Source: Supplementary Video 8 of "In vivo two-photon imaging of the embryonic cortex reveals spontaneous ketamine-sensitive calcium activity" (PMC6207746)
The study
The authors image calcium signals and cell motility in the cortex of live E14-15 mouse embryos still connected to the mother by the umbilical cord, and test the anaesthetic ketamine, an NMDA receptor antagonist.

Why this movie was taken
It is the after-ketamine partner of Video 7, filmed without ketamine. An E14 embryo, mother under isoflurane, received ketamine (1 µl, 50 mg/ml) into the brain ventricle. Cells are loaded with Fluo-4AM, a calcium dye that fills the cell and shows its shape; brighter means more dye or higher calcium. Single greyscale panel, one focal plane. Acquisition was about 1.2 frames per second; some motion-damaged frames may have been removed and stacks were filtered and registered, so real time is uncertain. Many file frames are repeats (about 359 distinct of 1077). Stated field 126 × 126 µm, about 1 µm per pixel; playback 50 fps. The mouse line used here is not stated. No clock or labels.

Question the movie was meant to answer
How do the cells and their protrusions behave over time after ketamine injection?

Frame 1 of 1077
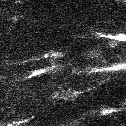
These are cells of the E14 mouse cortex, a wall still being built, where newborn neurons must crawl to their places. Most in this plane are spindle-shaped, with a swollen body tapering into a thin process, and they lie roughly parallel, as migrating neurons often do. They are probably neurons travelling tangentially, perhaps interneurons, but no marker confirms this, and radial processes cut obliquely could look similar.

In other work, such neurons extend a leading process whose tip branches and samples the surroundings, then pull the nucleus forward in steps. Calcium entry, partly through NMDA receptors opened by ambient glutamate, helps regulate the cytoskeleton that drives this. Ketamine blocks those receptor channels, so the experiment asks whether cells and protrusions still move without that input.

The drug has already been given, and the cells still hold Fluo-4 and their polarized shape. One strongly loaded cell narrows to a process with a small, apparently forked tip, possibly a growth cone; a neighbour below it sends out a long, tapering process. Other bodies are dim and grainy, through less dye, lower calcium or lying partly out of focus. One frame cannot show whether any cell is moving or signalling; the shapes alone would fit either paused or migrating cells.

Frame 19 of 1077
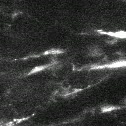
The cells hold their polarized shape over this stretch, probably some 7-15 s. Bodies and processes shift together by about 2-3 µm, so the tissue is drifting or pulsing in the living embryo; neurons crawling on their own would change position relative to one another, and none clearly does.

The long process on the lower of the two strongly loaded cells now shows a short twig almost at right angles to its tip. It persists, and was probably hidden by noise at the start rather than newly grown; the graininess I noted in dim bodies was largely that noise too. Such a twig could be a side branch or filopodium sampling the surroundings. Below it, a dim, broad cell gives way to a sharper thin strand, most simply a slightly different depth in focus.

No cell shows a clear calcium rise, though the strongest are saturated and could hide one. Seconds are too short to judge ketamine's effect on migration, because in other work cortical interneurons pause about half an hour between nuclear steps (PMC7642122).

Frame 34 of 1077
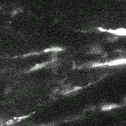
The neurons still show no movement of their own over these few seconds, in which the whole group is carried about 2-3 µm the same way. The tissue probably also moved slightly in depth, so the focal plane now cuts the cells at another level. The spindle cell in the left half dims and its outline softens, while its neighbour just above stays bright but loses the bright point at its process tip. A fall in calcium could dim a cell, but blurring along with dimming fits defocus better.

A faint strand now links these two cells more distinctly. It may be a process of one of them, or a third cell crossing at another depth; contact cannot be shown here.

The side twig fades without clearly shortening, and the forked tip of the strongly loaded cell looks more like a single stub. Actin-driven filopodia can change within seconds, but the shared focus change makes retraction uncertain. These changes therefore give no evidence yet of what ketamine does.

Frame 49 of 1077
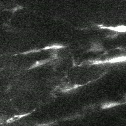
The neurons keep their positions relative to one another, so again none has crawled. The whole group is carried about 3 µm the same way, as expected if the living tissue itself is shifting. Several fine processes sharpen together, which suggests the focal plane has moved back through them.

The strongly loaded upper cell shows two small prongs at its process tip again, so the single stub I described was probably a focus effect and not retraction. A growth cone can rearrange this quickly, however, so real remodelling of the tip is not excluded. The side twig on the cell below is also distinct again, about 10 µm long and joined to the process by a thin bent segment. It has lasted since early in the movie, probably ten seconds or more, which suits a stable side branch better than a brief filopodium.

No cell brightens as a whole. The spindle cell's small bright spot is probably local dye or a thicker part in focus, not a calcium transient.

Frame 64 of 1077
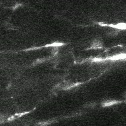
The neurons are still being carried by the tissue and not crawling: all shift the same way by about 1.5-3 µm, mostly across their long axes, and none advances along its own process. The two strongly loaded cells move slightly farther than those below, so the tissue is probably deforming or tilting a little. Repeated shifts in one direction now favour slow drift over heartbeat or breathing, which should swing back and forth.

The sampled depth is changing too. The spindle cell gradually blurs and loses its bright spot, while its upper neighbour's process becomes traceable farther from the body. Between the strongly loaded cells, a fine bright strand sharpens along the edge of a hazy body. It emerges gradually in place, without an advancing tip, so a neurite coming into focus is likelier than new growth or a local calcium rise.

The side twig keeps its bend while its outer part fades. No whole-cell calcium transient is evident, and ketamine's effect remains untested.

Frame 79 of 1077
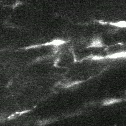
The neurons' side processes come into view as the tissue carries a new depth into focus; the cells themselves still do not crawl, shifting together by only about 2 µm. The side twig on the lower strongly loaded cell is now traceable for roughly 14 µm, so its earlier fading was not retraction. Below the bright cell in the left half, a hooked strand also sharpens, mostly late in this interval. Both appear along their length within a few seconds, without an advancing tip, faster than filopodia usually grow. Processes crossing the main alignment suggest branching or a second set of fibres, but the hook's parent cell is unclear.

The hazy body between the strongly loaded cells brightens progressively, most near the end. This is the best calcium-rise candidate so far, though the left cell's body also broadens while the thin strand near the centre blurs, so refocusing remains likelier. If the brightening then decays while neighbouring structures stay sharp, a transient would become more convincing.

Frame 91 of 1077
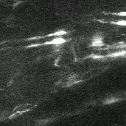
The embryo's tissue probably jerked by about 8-9 µm at the end of this interval, and the neurons were carried with it. The bright spindle-shaped cell in the left half, the strongly loaded cells and a lower-left strand all gain a parallel copy, offset in nearly the same direction, while many originals dim. This bright cell, which I call the spindle cell from here on, is the upper neighbour of the spindle that faded earlier. Separate neurons would not appear together in one step, so these are most likely the same cells recorded at two positions and blended by filtering, not arrivals or divisions. If motion-damaged frames were removed here, the move may have taken longer than it looks.

Before the jerk, the hazy body kept brightening over a few seconds, reaching more than twice its earlier level, then levelled off. The beaded neurite beside it sharpened and the left cell broadened, while the hook's outer part faded, so a depth change remains likelier, although a slow calcium rise in that body is possible. Its final dimming is shared by neighbours and cannot count as the calcium decay I was waiting for.

No neuron clearly migrates under its own power.

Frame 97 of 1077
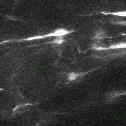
The displaced tissue now holds its new position and the neurons have stayed there: they were carried about 8-9 µm in one jump, mostly across their long axes, and have not sprung back. As the old copies fade, the new ones strengthen in the left spindle cell, both strongly loaded cells and the lower-left strand. This supports my reading of one set of cells averaged at two positions, so the fading is not calcium loss.

The lower cell's side twig reappears at the shifted place with its bend intact, fitting a stable branch that survived the jolt.

Near the centre, a compact body with a thin tapering process emerges where the earlier hazy cell and strand would now lie. It is probably that cell's soma coming into focus, although a calcium rise cannot be excluded.

The slowly brightened body is dimmer at its shifted position beside a sharp neurite. That could be calcium decay, but its blur and the simultaneous jump favour a depth change. Ketamine's effect on migration remains unresolved.

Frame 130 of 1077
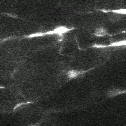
The neurons keep their positions relative to one another after the jolt, and the tissue now creeps only another 2-3 µm in the same direction. Old copies fade within roughly ten seconds, including the one under the bright spindle cell, confirming that no second neuron lay there.

That cell can now be followed into a beaded stalk leaving its body, apparently continuous with the hooked strand whose parent I could not identify. If so, it has a side process of about 20 µm running across its main axis; a crossing fibre at another depth remains possible. It gains contrast in place without an advancing tip, so this is not outgrowth.

The hazy body sharpens into a rounded soma that may join the beaded neurite. It recovers only to about half its brightness just before the jump, even after the blended copies have gone. Its rise and fall therefore cannot be put down to blending alone. Calcium decay is possible, but the fall came with the jump and its outline changed, so a new depth is likelier.

The central cell's process fades distally as a faint curved continuation appears, probably a change in depth. No clear-cut calcium transient or migration is visible, but roughly 15-30 s is too short to attribute that to ketamine.

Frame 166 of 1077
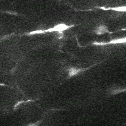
The neurons keep their spacing and none crawls, while the tissue carries them a further 2-2.5 µm the same way over roughly 15-30 s. This slow creep again tilts different stretches of neurite into focus.

The upper strongly loaded cell gains the most: beyond the tip I called forked, a fine process can now be followed for about 20 µm before bending away. It was already faint and sharpened along its length late in the interval, so this is not outgrowth. My possible growth cone there was therefore probably a branch point or narrowing partway along a longer neurite.

The central cell's process now joins the curved continuation as one tapering process. Under the spindle cell, the beaded stalk looks more like a small curl without lengthening, and the strand beyond it sharpens briefly, then fades. Slight bending of the stalk is possible, but their continuity remains unproven.

The rounded soma stays steady, with no calcium transient.

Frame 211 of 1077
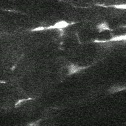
The spindle cell's possible side process now looks more like one continuous branch. The curl under its body gives way to a tapering stalk, with two small swellings lined up beyond it and a short crosspiece at the far end, about 20 µm from the body. The swellings stay at nearly the same distance from the soma as their contrast changes, so this is not outgrowth or transport along the branch. The curl's replacement is probably mostly a change in depth, although local bending or remodelling near the soma is possible. The gaps still leave continuity unproven.

The tissue carries all the cells another 2-3 µm the same way over roughly 20-40 s, and none crawls. The side twig's bent base and the upper cell's distal process fade as the rounded soma becomes about a third brighter and more angular. That soma could have a modest calcium rise, but its changing outline favours refocusing. Ketamine's effect on motility remains unresolved.

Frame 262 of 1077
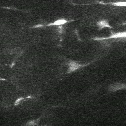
The spindle cell's side branch now looks more like one structure: midway through the interval, faint dye bridges part of the gap between its stalk and the nearer swelling. That swelling stays about 14 µm from the soma, so the branch appears stable, neither growing nor carrying the swelling outward. The far crosspiece fades at the end without clearly pulling back.

The spindle cell's main process dims gradually and its swelling loses saturation. Falling calcium could do this, but the lower strongly loaded cell's process tip dims as well, while the upper cell's distal process sharpens again over 20 µm or more. Such opposite changes fit tissue tilting through the focal plane better. The side twig holds its length of about 11 µm.

The tissue carries all the cells another 2-3 µm the same way over roughly 20-40 s, and no soma advances along its process. The twig and branch therefore persist after ketamine over this short time, but without the untreated movie this cannot be called a drug effect.

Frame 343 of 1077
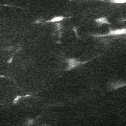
The spindle cell gives a hint of movement of its own, but a weak one. Over roughly 35-70 s the centre of its soma moves about 1-2 µm farther along its axis than the crossing branch and the nearby side twig. Most of this comes from the rear: the trailing edge draws in 3-4 µm while the front moves only 1-2 µm, hardly more than the tissue around it, so the bright soma shortens as it closes on a swelling in the process ahead. In other work, migrating interneurons move the nucleus into such a leading swelling, so the start of nuclear advance is possible. But the swelling dims as its outer process fades, and the lower strongly loaded cell shifts similarly, so a tilted spindle passing through focus is more likely.

The branch lags behind the soma by only about 1 µm, which slightly weakens my view that the two are one structure; a crossing fibre becomes more plausible.

The side twig keeps its 10-11 µm length, though its attachment is no longer visible; its outer end now looks knobbed, perhaps forked. The tissue carries the other cells 1.5-3.5 µm, with no clear calcium transient. Continued soma advance with sharp neighbours would show that migration persists after ketamine.

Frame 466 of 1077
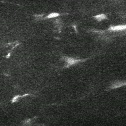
The spindle cell probably keeps advancing. Over roughly 50-100 s its soma slides steadily along its axis, about 2-3 µm farther than the nearby side twig and crossing branch, again closing on the dim process ahead. This time the front and rear edges move together and the soma stays bright, compact and unstretched, and the lower strongly loaded cell's edge no longer slides with it, which weakens my tilt explanation. In other work, motors and the cytoskeleton carry the nucleus into the leading process in such bursts. If this is one, migration is not fully stopped by ketamine, but the rounded soma also shifts somewhat in this direction and the trailing process moves too, so uneven drift or an oblique cell is not excluded.

The swelling ahead spreads into faint streaks, perhaps a branching tip or another depth. The lower cell's process and the central cell's distal process fade while a hooked neurite at the left sharpens, as refocusing would produce. The twig persists. The tissue carries most cells 2-5 µm, taking the upper strongly loaded cell out of view, and no clear calcium transient appears.

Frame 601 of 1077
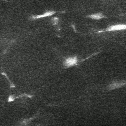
The spindle cell's apparent advance now looks less like migration. Over roughly 55-110 s its trailing end slides about 3 µm beyond the nearby twig, and its compact soma gradually becomes a long bright band filling the process ahead. A nucleus squeezing into a leading process could do this, but its trailing process shifts too. The rounded soma slides nearly 4 µm and the small lower-left neuron 4-5 µm in the same direction, and the lower strongly loaded cell extends that way. Several tilted cells passing through focus together now explain this better, so I lean less toward migration persisting after ketamine. The dim patch beneath the spindle sharpens and stays behind, favouring a separate crossing structure.

The central cell changes from a hazy triangle into a bright soma with a process traceable for about 30 µm, while its body stays put. A slow calcium rise could contribute, but the process fades at its base as its outer part sharpens, which favours refocusing.

At the left, the hooked neurite fades and another strand, ending in a small foot, appears along its length, again without visible outgrowth. The tissue's sideways drift has almost stopped.

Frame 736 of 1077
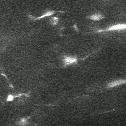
The spindle cell's apparent advance stops. Over roughly 55-110 s its soma keeps its place, while the nearby side twig shifts 1-2 µm away from it, opposite to the earlier slide, and the central soma, ring and lower strongly loaded cell shift about 1 µm in the direction of that slide. The soma therefore gains no consistent ground on its neighbours. Migrating interneurons do pause between nuclear steps in other work, but the bright band also narrows, while a kinked trailing process and the thin process ahead become clearer. A tilted cell passing through focus still fits best, and migration after ketamine remains unproven.

The best candidate for real remodelling is now the small cell at the lower left. Its body gradually rounds and brightens while its process loses about 2-3 µm of visible length. Retraction with rising calcium could do this, but the end blurs, and the body below it also becomes compact, so refocusing is likelier.

The central cell keeps its place and its process length for most of the interval; only at the end does the outer part fade. Meanwhile, the dim cell at the right sharpens and fine neurites parallel to the main axis appear near it, one with a beaded tip, with no visible outgrowth. The haze between cells also brightens slowly, perhaps from dye leaking or cells at other depths. Tissue depth thus probably still changes although sideways drift is small.

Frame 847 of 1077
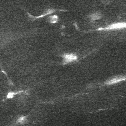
The neurons again show no advance of their own over roughly 45-90 s, while the tissue deforms around them: the central soma and cells in the lower half are carried about 3 µm, those near the spindle cell only 1-1.5 µm. The spindle's soma dims and thins as its trailing process sharpens into a curved, upturned strand. Falling calcium could dim the soma, but a tilted cell passing through focus explains both changes.

The small cell at the lower left stops rounding and its process stays attached, the base growing clearer as the outer end fades. This weakens my suggestion of retraction. The central cell's process also loses its bent base without moving away from the soma.

The patch beneath the spindle becomes a ring about 8 µm across, perhaps a rounded small cell or a looped process. Two fine neurite segments merge into one faint fibre over 40 µm long, without an advancing tip. The beaded tip I described was probably not an ending: bright spots come and go along that neurite, and cannot be tracked as cargo.

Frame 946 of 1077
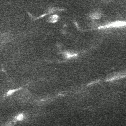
The small lower-left neuron shows that its earlier rounding was not lasting retraction. Over roughly 40-80 s its body gradually becomes a wedge tapering into its process, while the tissue carries it and the central soma about 2.5-3 µm. The cells near the spindle move only 0.5-1.5 µm, so uneven tissue deformation continues, and tilt alone could give this change of shape.

The dim cell at the right gains a probable long process. A streak sharpens in place along its axis and lines up with the faint fibre beyond, though a gap leaves the join unproven. The central soma narrows as faint strands appear around it, with no visible outgrowth, and a dim rounded patch slowly emerges close to its side; this could be a small cell, a bleb or the end of a process coming into focus.

The lower strongly loaded cell's side twig can again be followed through its bent base to the main process. Its survival over several minutes supports a stable branch. The ring beneath the spindle fills in slightly, favouring a small rounded cell over a loop. No soma advances, and no clear calcium transient appears.

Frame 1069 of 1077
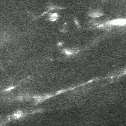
The long fibre now looks like one process. Over roughly 50-100 s its scattered segments join gradually, so it can be followed without a break for about 70 µm from a dim funnel-shaped swelling beside the small lower-left neuron. After a weak stretch it lines up with the dim cell at the right, about 90 µm in all, so their continuity is probable, not proven. Dye fills in along the length without an advancing tip, so the tissue has probably tilted the fibre into focus. The right cell fades as the funnel strengthens, so the process could belong to either; the funnel may be a soma or a large growth cone, and a radial glial fibre is not excluded.

Beside the central soma, the dim patch condenses in place into a compact bright body about 4-5 µm across. Sharpening and brightening together suggest focus, although a bleb or a small calcium rise is possible.

The lower-left neuron thins again, and the soma below it dims as a short process appears, which also fits refocusing. Uneven deformation persists: the central soma moves about 3 µm, the ring only 1-2 µm. The side twig survives, though its base fades.

Through roughly 7-15 minutes, ketamine-treated cells keep their processes, with no proven migration or calcium transient. Whether the drug causes that stillness needs the untreated partner.

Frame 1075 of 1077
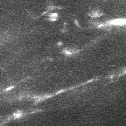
The cells do not visibly change over these last few seconds: somata, twig and fibre keep their positions relative to one another to within about 1 µm. The short process of the soma below the lower-left neuron looks a little crisper and the ring's texture varies, but both are within frame-to-frame flicker. The compact body beside the central soma also stays where it appeared. This is too brief to reveal nuclear steps, which take minutes in other work, but long enough for a fast calcium rise to show, and none does.

The funnel at the end of the long fibre keeps its shape and shows no protrusive activity, so it could be a soma, a quiet growth cone or part of a radial glial cell.

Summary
Young neurons in the embryonic cortex travel by extending a leading process and pulling the nucleus after it; in other work, calcium entry, partly through NMDA receptors, helps drive this (PMC4311642). Ketamine blocks those receptors. Here, spindle-shaped, roughly parallel cells, probably tangentially migrating neurons, keep polarized shapes and fine processes for about 7-15 minutes (estimated from the frame rate; removed frames would lengthen it). In the first fifth of the movie the tissue carries them nearly 30 µm, including a jump of 8-9 µm, then drifts more slowly while deforming unevenly. Tissue tilting through the focal plane probably explains most appearing and fading neurites, since they sharpen along their length without advancing tips. Between frames 262 and 601 the spindle cell seems to slide along its axis, but other cells slide the same way and it then stops and thins, fitting an oblique cell passing through focus. One side twig persists. A long fibre and a compact body beside the central soma emerge late, as diffuse haze rises. No clear calcium transient appears; the one candidate, a hazy soma that more than doubled in brightness before the jump and was halved after it, changed together with focus.

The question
The movie answers it partly. After ketamine, cells keep polarized bodies and at least one side twig (frames 79, 211, 601 and 1075), but no growth, retraction or cell advance is proven. The best migration candidate, the spindle cell (frames 262-601), stops by 736; the best retraction candidate, the lower-left neuron, had re-tapered by 946. In the untreated partner movie, one cell's forked process splays and closes and a small bud comes and goes on its soma, changes not seen here. That fits reduced protrusion motility after ketamine. But the two movies show different fields and cells, and changing focus here could hide small movements or imitate them. Stillness of somata says little, since cultured cortical interneurons pause about 31 minutes between nuclear steps (PMC7642122). Filming the same cells before and after drug or saline would settle the cause.

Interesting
First, the side twig on the lower strongly loaded cell keeps its angle and a visible length near 10 µm from early to late, despite the jolt. It may be a stable branch held by adhesion or microtubules. Persistence alone need not be a drug effect, because untreated interneuron side branches last about 29 minutes in culture (PMC7642122). Volumetric imaging with membrane, actin and microtubule labels, with and without ketamine, would test this.

Second, a probable fibre about 90 µm long, with a funnel-shaped end, lies parallel to the neurons (frame 1075). It could be an axon, a long leading process or part of a radial glial cell, and might guide migration. In a similar preparation Fluo-4AM loaded mainly neurons (PMC4701926), which favours a neurite. Its continuity is likely, its identity unknown; sparse labelling and staining for neuronal and glial markers would decide.

Third, the tissue moves fast at first, then slows and deforms unevenly. It could be relaxing after the injection or responding to uterine or embryo movement. The motion is clear, the cause a guess; saline-injected and uninjected embryos, imaged in volumes, would separate these.

